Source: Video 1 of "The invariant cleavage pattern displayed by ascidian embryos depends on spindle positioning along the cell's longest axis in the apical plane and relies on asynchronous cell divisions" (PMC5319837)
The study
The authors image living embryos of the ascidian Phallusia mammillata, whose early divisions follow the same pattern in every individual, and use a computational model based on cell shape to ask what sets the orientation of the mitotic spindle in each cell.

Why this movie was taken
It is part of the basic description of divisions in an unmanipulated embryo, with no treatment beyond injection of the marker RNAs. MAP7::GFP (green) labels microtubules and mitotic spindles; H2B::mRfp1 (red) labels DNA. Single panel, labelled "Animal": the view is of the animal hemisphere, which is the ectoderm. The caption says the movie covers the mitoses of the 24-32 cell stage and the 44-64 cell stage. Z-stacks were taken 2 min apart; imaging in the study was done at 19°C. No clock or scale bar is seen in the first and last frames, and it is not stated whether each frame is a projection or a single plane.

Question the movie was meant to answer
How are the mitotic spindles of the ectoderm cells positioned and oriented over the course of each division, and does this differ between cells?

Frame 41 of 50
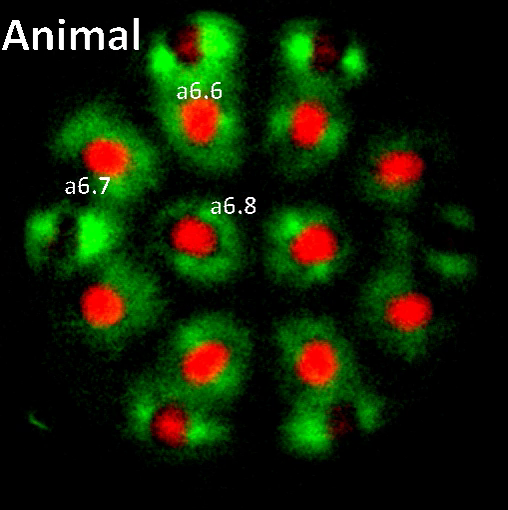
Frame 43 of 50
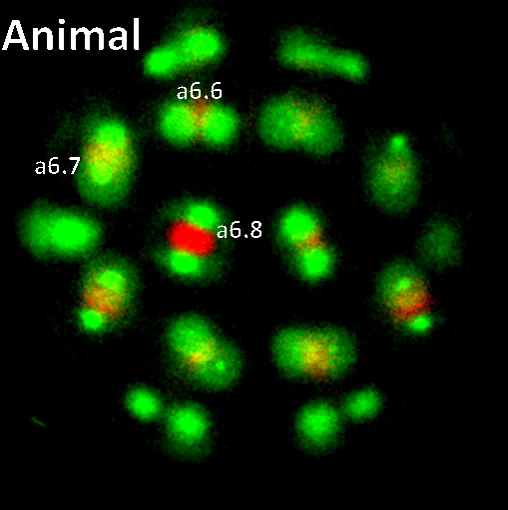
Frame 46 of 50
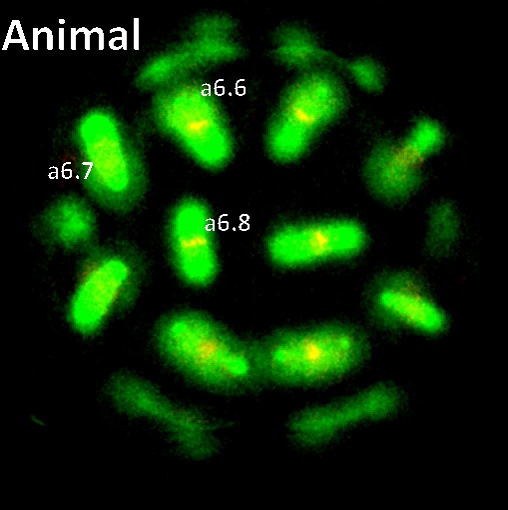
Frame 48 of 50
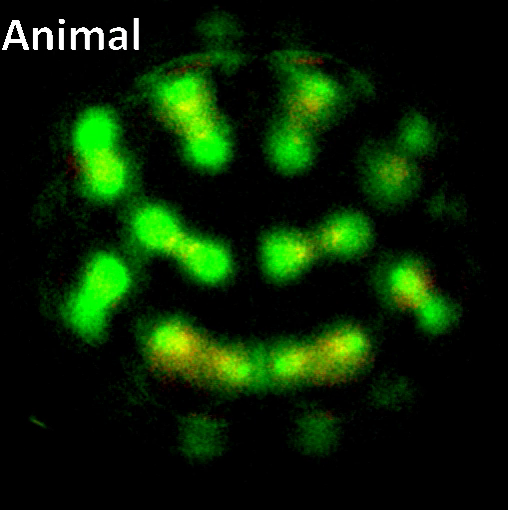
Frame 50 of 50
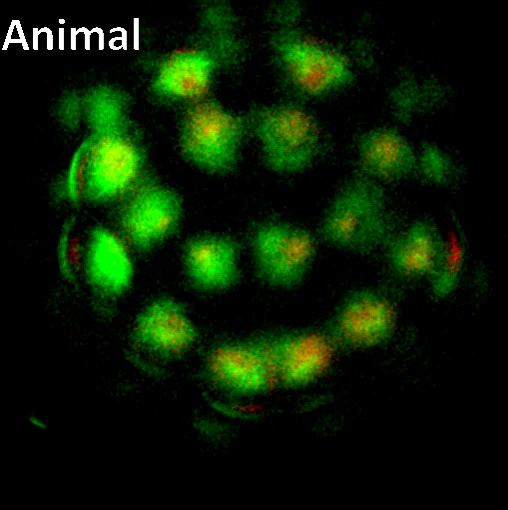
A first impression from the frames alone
Most a6.8 rotation comes in a late metaphase burst, timed to each cell's own anaphase. Seen: the unlabelled a6.8 spindle turns modestly from frame 44 to 45, then swings nearly 50° by frame 46, and its chromatin separates at frame 47. The labelled one turns about 20-25° by frame 46, makes its largest swing of about 40° by frame 47, and separates at frame 48. The largest turn therefore falls one frame before separation in both, although they are one frame out of step. The a6.6 pair also makes its main turns with plates present. This differs from the steady turning stated in the summary. Inference: a cell-autonomous mitotic switch, perhaps falling Cdk1 activity, longer astral microtubules or cortical dynein loading, may open a short window in which the spindle can respond to its orientation cue.

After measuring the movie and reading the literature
Sea squirt spindles turn mostly mid-division
In one sea squirt embryo the spindles of two mirror-image cells turn by about 80 degrees, fastest in the two minutes or so before their chromosomes part, but two neighbouring cells do not share this late peak, and the speed-up does not need a special timing switch.

Nothing in this movie can test cause: there is one embryo, a frame about every 2 min, and no marker of Cdk1, dynein or asters. What can be checked is the turn itself.

The turn is real. With label text masked, the left a6.8 spindle stays at 70° in frames 44 and 45, then moves 29°, 36° and 14°. The right moves 14°, 22°, 39°, 1° and 8° from frame 43. Chromatin is in two masses at 48 on the left; on the right it broadens at 47 and is clearly split at 48. The largest step therefore comes in the last interval before separation in 2 of 2 a6.8 cells. In the a6.6 pair it does so in 0 of 2: the left peaks one interval earlier and the right turns almost steadily. a6.7 left turns early. "Burst" is too strong for the left a6.8, where two steps are similar, and blurred cells such as b6.8 left scatter by up to about 20°.

"Own anaphase" is not established as the clock. Envelope breakdown is also one frame apart in the two a6.8 cells, and both take four frames from breakdown to separation. Half-turn is 2.3 and 2.1 frames after breakdown, or 1.7 and 1.9 before separation. This suggests each cell follows its own mitotic progress, from two cells only.

A switch is not needed. Fig. 1C shows this embryo at frames 44 and 47 with predicted long axes, which I read by eye. The a6.8 spindles start 88° and 79° away. A torque toward the long axis is weakest there and strongest at 45°, so it gives a wait and then a fast swing. This two-parameter form beats constant speed in 3 of 4 cells. Evidence against it is also clear: a6.6 right fits constant speed better, starts past perpendicular and does not wait; delay does not follow starting angle across the four cells; the left fit breaks if the axis shifts 10°; and the right cell's largest step exceeds the fit. A delay followed by steady turning fits all four as well or better, with more parameters and only five points each. I put torque at 0.4, assembly delay at 0.3 and a switch at 0.1.

The paper reports the turn and endpoint deviations, and its Fig. 3B shows apical expansion in these cells; I found no kinetics in any of its eight figures. Metaphase rotation to the long axis before anaphase is known in Xenopus epithelium, and ascidian 4-cell spindles tilt at anaphase onset. What remains new is a coarse step sequence in a few cells. Imaging every 10-20 s across embryos, and metaphase arrest, would decide.

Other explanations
1. A delay for spindle assembly after NEB, then steady turning to a stop (about 0.3). For: best 3-parameter fit in 4 of 4 cells, but 5 points each; left a6.8 does not move 44>45 while its separate poles join into a spindle. Against: right a6.8 turns 14° in its first interval; fitted delays differ (1.21, 0.62, 0.74, 0.07 frames).
2. Late-metaphase switch, the reader's idea (about 0.1). For: late peak in 2 of 2 a6.8 cells; oversized right step. Against: 0 of 2 a6.6 cells and not a6.7 left; NEB clock fits equally; no Cdk1, dynein or aster readout.
3. Cell shape change in mitosis (about 0.1). For: Fig. 3B shows a6.8 apical fraction rising 0.13, 0.20, 0.27 from interphase to metaphase; Fig. 1C outlines look more pointed at +6'. Against: paper says predicted axes do not change between prophase and anaphase.
4. Coarse sampling or measurement error (about 0.1). Two-minute frames can make a smooth turn look like a burst; blurred cells scatter by up to about 20°. Against: a6.8 angles are threshold-stable and both poles are stated to stay in plane.

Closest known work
Nearest opened: PMC5319837 (source), the same turn in the same embryo, endpoints only. What is left as new is the 2-min step sequence in a few cells.

- PMC5839792 (opened): Xenopus epithelium; it summarises Larson and Bement 2017 (original not found). In metaphase spindles rotate slowly to the cell's long axis, then oscillate, then anaphase; Myo10 depletion or Wee1 inhibition left rotation largely unaffected. Same: alignment before anaphase. Differs: species, slow rotation, oscillations.
- PMC8691831 (passages opened): ascidian 4-cell stage B3 spindle tilt grows from 9.6° to 21.3° at anaphase onset, attributed to the CAB. Same: ascidian spindle movement near anaphase. Differs: small, polarity-driven, at anaphase.
- PMC3048034 (attempted for Minc 2011; not open). The sin2 torque form rests on established knowledge.
- Negishi and Yasuo 2015: cited by the source, not found openly.

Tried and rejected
- The first version gave the torque account 0.65. Four-cell counts, axis sensitivity and the delay model lowered it.
- The claim that the cell nearest 90° waits longest was dropped: it held for the a6.8 pair but fails with a6.6 right.
- Aligning to anaphase against NEB cannot decide, as the interval is 4 frames in both a6.8 cells.
- A check failed on empty masks, rerun as; its rows for frame 42 (and 43 in left a6.8) mostly missed one pole and were not used. A check gives 66-74° there for the left cell.
- H2B timing of a6.7 left was uninterpretable, double-peaked already at frame 45.
- A log-tan rate test was dropped as too dependent on the end angle.

